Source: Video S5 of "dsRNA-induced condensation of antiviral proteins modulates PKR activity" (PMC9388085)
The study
The authors transfect cultured human A549 lung cells with poly(I:C), a synthetic double-stranded RNA, and ask where the RNA sensor kinase PKR is in the cell and how this relates to its activation. Active PKR phosphorylates eIF2α, which represses translation.

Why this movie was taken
It belongs to a set of live recordings used to compare the two proteins in space and time in single cells. The cells are most likely PKR/RNase L double-knockout A549 cells with stably introduced mApple-PKR (taken to be magenta) and GFP-G3BP1 (taken to be green; G3BP1 is a stress granule marker, used as a readout of translational repression). Single merged panel. The printed clock runs from 25.0 to 62.5 min, presumably after transfection; 16 frames, about 2.5 min apart. The scale bar length is not stated for this file.

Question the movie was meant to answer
Does the distribution of either protein change after poly(I:C), and if so when and where in the cell, relative to the other?

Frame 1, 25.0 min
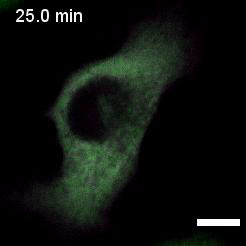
This A549 lung cell is still in its resting arrangement, with its double-stranded RNA alarm apparently not yet tripped. PKR normally exists as inactive monomers; when double-stranded RNA such as poly(I:C) brings copies together, they dimerise, phosphorylate one another and then phosphorylate eIF2α. Ribosomes can then no longer load initiator tRNA efficiently, polysomes run off, and the exposed mRNA is bound by G3BP1, which condenses with it into stress granules. Because RNase L, which would otherwise degrade cellular mRNA, is probably absent here, the PKR branch can be read more cleanly.

At 25 min, G3BP1 is spread through the cytoplasm and largely excluded from the nucleus, with no granules, as expected while most mRNA is still being translated. mApple-PKR gives a weaker signal that blends with G3BP1 across the cytoplasm and shows no distinct clusters. A faint strip of cytoplasmic signal crosses the nuclear region, probably a fold in the nuclear envelope or cytoplasm lying above or below it. The fine mottling probably reflects organelles that exclude both proteins.

Diffuse PKR does not prove inactive PKR, since small complexes would be unresolved, and poly(I:C) itself is not labelled. The test is which protein gathers first, and where.

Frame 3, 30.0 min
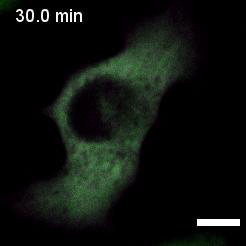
The cell stays in its pre-response state through 30 min: neither protein has visibly gathered, so there is still no order to read between them. G3BP1 remains spread through the cytoplasm without granules, which suggests that translation has not been shut down enough to release the mRNA that would drive its condensation. PKR stays equally diffuse and shows no clusters. The poly(I:C) may still be held in endosomes or lipid complexes, where cytosolic PKR cannot reach it, but the movie cannot distinguish this from early PKR activation below the resolution limit.

The cell is alive and moving meanwhile. Its ends shift slightly, and the small spaces that exclude both proteins rearrange between frames, as moving organelles or vesicles would. The strip over the nucleus persists but changes shape, which fits a flexible fold or overlying cytoplasm rather than a forming granule.

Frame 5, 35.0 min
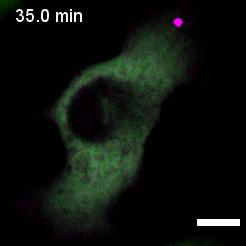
PKR gathers first, and at a single place: a compact, intense mApple-PKR focus appears at the thin outer end of one arm of the cell by 32.5 min and is still there at 35 min, slightly larger and barely displaced. G3BP1 shows no matching enrichment there and forms no granules elsewhere, so concentrated PKR precedes any visible sign of translational shutdown.

Probably poly(I:C) has become accessible to cytosolic PKR near the cell edge, and its long duplexes let many PKR molecules, perhaps with other double-stranded RNA-binding proteins, assemble together. Crowding there could favour dimerisation and autophosphorylation, but the focus itself does not show that its PKR is active; it might equally store or restrain the kinase. Its signal looks saturated, so its PKR content cannot be judged, and a bright transfection complex arriving from outside or from another focal plane remains possible. Most of the cytoplasm still holds diffuse PKR.

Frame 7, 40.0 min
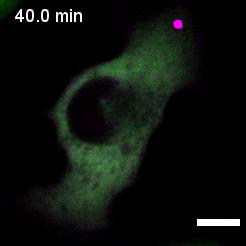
PKR stays concentrated at its single site through 40 min while the rest of the cell still shows no stress granule response. The focus, first seen at 32.5 min, persists with little change in size, and G3BP1 remains smooth throughout the cytoplasm, including around the focus. The lead of PKR gathering over visible G3BP1 condensation is therefore at least 7.5 min.

A lag like this is plausible even if the clustered PKR is already active: phosphorylated eIF2α must build up enough to block its exchange factor eIF2B, and ribosomes must then finish and leave their mRNAs before G3BP1 can condense with them. It fits equally well with PKR held there in a poorly active state, or with too little active kinase to affect the whole cell.

The focus drifts slightly toward the cell body, while faint cytoplasm now extends beyond it. That makes an attachment within or on the cell more likely than a freely floating complex, though it does not prove that the focus is cytosolic.

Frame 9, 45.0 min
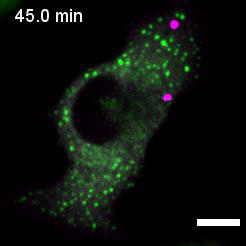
The cell now mounts its stress granule response, probably because translation has been repressed enough to release mRNA from ribosomes for G3BP1 to condense with. By 42.5 min, 10 min after the first PKR focus was seen, G3BP1 forms small granules almost only in the arm holding that focus. By 45 min they fill the opposite arm and the thin rim around the nucleus, while the diffuse G3BP1 between them there dims as it is drawn in.

This order fits a signal that starts near the clustered PKR and spreads, perhaps as phosphorylated eIF2α or active PKR diffuses. Three companion cells of the study also form granules first around their focus, which makes coincidence less likely. It does not show that the focus is where eIF2α is phosphorylated: in H4 cells, PKR clusters did not recruit eIF2α, and preventing clustering raised its phosphorylation (PMC9086502), so active PKR outside the focus could carry the signal. Local differences in mRNA or granule threshold could also contribute.

A second PKR focus appears at the cell edge beside the nucleus by 42.5 min and enlarges, too late to have visibly preceded the granules. Neither focus shows G3BP1 enrichment, so the two proteins form separate assemblies, and some PKR stays diffuse.

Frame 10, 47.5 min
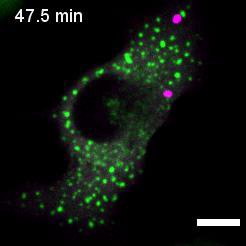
The cell's stress granules are now coarsening rather than just multiplying: G3BP1 sits in larger, brighter and better separated granules in both arms, while the diffuse pool and the finest specks between them fade. Neighbouring granules probably meet and fuse like liquid droplets while also taking in more mRNA released from ribosomes. In the arm with the first PKR focus, close to the nucleus, an elongated granule lies where two bright ones sat side by side at 45 min, which suggests a merger caught before rounding up, although 2.5 min sampling cannot prove it. Granules also become distinct in the cytoplasm next to the nucleus on the opposite arm's side, which was still largely diffuse, so the response is now nearly cell-wide.

Both PKR foci persist with little change in size, and no new ones appear. A G3BP1 granule now touches the first focus without visibly mixing with it, strengthening the view that they are separate assemblies. Contact alone shows no exchange between them.

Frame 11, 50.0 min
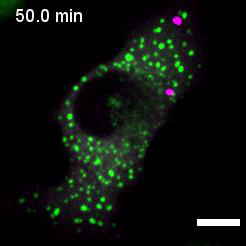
The cell's stress granules keep coarsening, and they now behave like liquid. The elongated G3BP1 granule beside the nucleus, suspected of being a merger at 47.5 min, is a compact, nearly round body in the same place at 50 min. Surface tension would round up a fused droplet this way within minutes, so the merger reading is strengthened. In the arm with the first PKR focus, the fine specks and haze have thinned further and the remaining granules are better separated, probably through both fusion and continued uptake of G3BP1 and mRNA. The opposite arm still holds many small granules, so it appears to lag.

PKR does not follow: both foci keep about the same size, and the granule that touched the first focus remains a separate neighbour. A small G3BP1 granule now presses against one side of the second focus, slightly overlapping its edge, but the body of the focus stays free of G3BP1, so this is contact rather than mixing. The cytoplasm running along the nucleus beyond the second focus stays poor in granules, so a PKR focus nearby does not by itself ensure local granules, although that region may be thin or out of focus.

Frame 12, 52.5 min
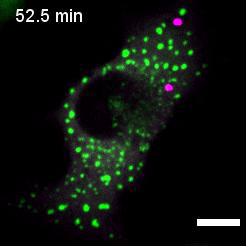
The stress granules in the opposite arm are now catching up, coarsening mainly by joining neighbours. Toward its end, two separate G3BP1 granules at 50 min have given way to one elongated body spanning their positions, and nearer the nucleus several granules crowd into a lobed cluster. Fine specks thin out around them. These look like fusions caught before rounding up, though touching granules that are not resolved could look similar. In the arm with the first PKR focus, the large granule beside the nucleus stays compact and round, as a completed merger should.

The granule-poor cytoplasm along the nucleus gains small granules only at its end toward the opposite arm. The stretch nearer the second PKR focus stays sparse, so local granule number does not simply follow PKR clustering.

Both PKR foci keep their size without G3BP1 enrichment. The granule beside the first focus now sits clear of it, so their proximity led to no visible merging, unlike what G3BP1 granules appear to do with one another.

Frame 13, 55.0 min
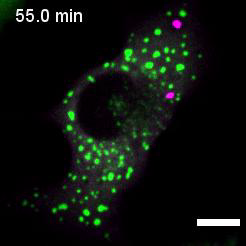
The stress granules keep coarsening by joining, now at several sites in both arms. In the arm with the first PKR focus, one large G3BP1 granule lies where two neighbours sat at 52.5 min, and the big round granule beside the nucleus now carries a smaller one pressed against it, probably the start of another fusion. In the opposite arm, the elongated body near the end has shortened into a compact granule with a small tail, and the lobed cluster is more compact. Partial rounding like this supports fusion over mere touching, while a new dumbbell-shaped pair at that arm's edge suggests merging is still under way. Fewer, larger granules with little new seeding would fit a largely completed mRNA release.

The second PKR focus shifts along the cell edge, away from the outer arm, and small G3BP1 granules flank it as they did at 52.5 min, some close enough to touch. Even so, neither focus visibly mixes with G3BP1 or clearly changes size, so PKR remains a separate assembly despite repeated contact. The nearby cytoplasm along the nucleus stays granule-poor.

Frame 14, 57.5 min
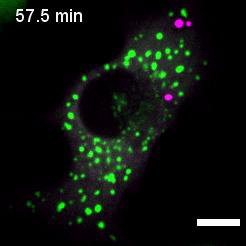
PKR is still being gathered late in the response: a third, smaller mApple-PKR focus now sits beside the first at the arm's outer end. It may be a new assembly on nearby poly(I:C), a piece shed from the first focus, or one that moved into the focal plane. The first focus has not shrunk, which argues against a large split. Since granules already fill the cell, this focus cannot have triggered them. None of the three shows G3BP1 enrichment.

The stress granules keep remodelling by contact and fusion. In the opposite arm, the tailed granule has rounded up and two neighbours near the end have become one elongated body, as liquid droplets would. Not every contact ends in fusion, though: the dumbbell at that arm's edge is now two separate granules, so my reading of it as a merger was probably wrong. The granule pressed against the large round one beside the nucleus has not merged either; they now form part of a short chain.

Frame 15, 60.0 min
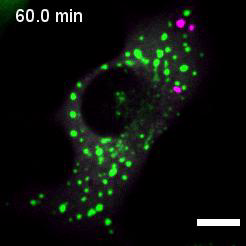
The stress granules are still being rearranged, and their contacts look changeable. Beside the nucleus, the large round G3BP1 granule has left the short chain seen at 57.5 min and is now drawn out toward a granule on its other side. The lobed cluster in the opposite arm is now a compact body with a small tail, as expected of slow fusion, while two large granules near that arm's end have come into contact. Several granules trail beaded streaks, perhaps because flow or microtubule-based transport moves or stretches them.

The strip over the nucleus, already beaded at 57.5 min, has tightened into a few separate small G3BP1 granules. That supports it being cytoplasm in a fold or overlying layer, which takes part in the same response, though its granules come later and stay smaller than those in the arms.

The second PKR focus moves toward the outer arm and sits against two G3BP1 granules without visible mixing, and the third separates slightly from the first. All three persist as assemblies distinct from stress granules, so PKR stays clustered well after granules form; whether it is still active there is not shown.

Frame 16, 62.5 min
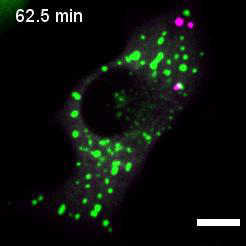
The second PKR focus now partly overlaps a stress granule, the first clear overlap of the two assemblies in this movie. One side of the focus remains PKR alone and the far side of the granule G3BP1 alone, so this looks more like docking, or one lying above the other, than full mixing; movement between channel exposures could add to it. The two outer foci remain free of G3BP1.

Stress granules keep trading partners. In the first focus's arm, two large granules are joined into one dumbbell, while the large granule beside the nucleus has lost one neighbour and now abuts another. On the nuclear rim, one granule is elongated where two sat, probably a fusion. The pair near the opposite arm's end still touches without rounding up, so fusion is slow or incomplete.

Overall, PKR clustered about 10 min before G3BP1 condensed, mostly at separate sites. That order fits PKR triggering translational shutdown, but does not show where PKR was active.

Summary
PKR senses double-stranded RNA by assembling on it and autophosphorylating; active PKR phosphorylates eIF2α. Translation initiation falls, ribosomes run off, and G3BP1 condenses with the freed mRNA into stress granules. From 25 to 30 min both proteins were diffuse in the cytoplasm of this cell. By 32.5 min PKR had gathered into one compact focus at the outer end of one arm, while G3BP1 stayed smooth through 40 min. By 42.5 min small G3BP1 granules had formed, almost all in that arm, and a second PKR focus lay at the cell edge beside the nucleus. By 45 min granules filled the opposite arm and the nuclear rim, and diffuse G3BP1 fell, most clearly in the opposite arm. The granules then became fewer and larger, probably by fusion and continued uptake, although some contacts separated again. PKR stayed in its foci and partly diffuse, and a third focus appeared at 57.5 min. Translation and PKR phosphorylation were not measured, so those links come from other work.

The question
Yes, both proteins redistribute after poly(I:C). PKR changes first, gathering at one peripheral site by 32.5 min; G3BP1 follows by 42.5 min, first in the same arm and then nearly cell-wide by 45 min. The 35 and 40 min frames show PKR clustered without granules. The 55 min frame shows the assemblies as separate neighbours; a granule touches the edge of one PKR focus at 50 min and partly overlaps that focus at 62.5 min. The movie answers timing and location clearly for this cell, in one optical plane and without a poly(I:C) label. Four companion cells of the study also show PKR foci before granules, after shorter lags. None shows whether clustered or diffuse PKR was the active pool. In H4 cells, PKR clusters did not recruit eIF2α, and preventing clustering raised its phosphorylation (PMC9086502), so the focus need not be the working site.

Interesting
Granules appeared in the first focus's arm about one frame before the opposite arm. In three companion cells they also started around the PKR focus; in a fourth they appeared nearly everywhere within one frame. Phosphorylated eIF2α or active PKR might spread from a local source, or that arm might have a lower granule threshold. I am fairly sure of the order, unsure of the cause. Faster volumetric imaging with labelled poly(I:C), plus phospho-eIF2α staining at fixed times, would test it.

The cytoplasm beside the nucleus near the second PKR focus stayed granule-poor. The cell edge there advanced throughout, by about 0.6 of the scale bar at its widest, so this may be thin, newly spread cytoplasm; it could also be out of focus or crowded with organelles. The pattern is fairly clear, its cause unknown; z-stacks with ER, Golgi and mRNA labels would help.

The neighbouring cell at the field's corner shows no visible granules through 62.5 min. At matched G3BP1 brightness it has roughly a sixth or less of this cell's mApple-PKR signal, near background, so it probably expresses little tagged PKR. If the background is indeed PKR-knockout, it may simply lack the sensor; poor RNA uptake is an alternative. Confidence is moderate for its low PKR and low for the cause, as only an edge is visible. Wider fields relating PKR level and labelled poly(I:C) to granule onset would test this.

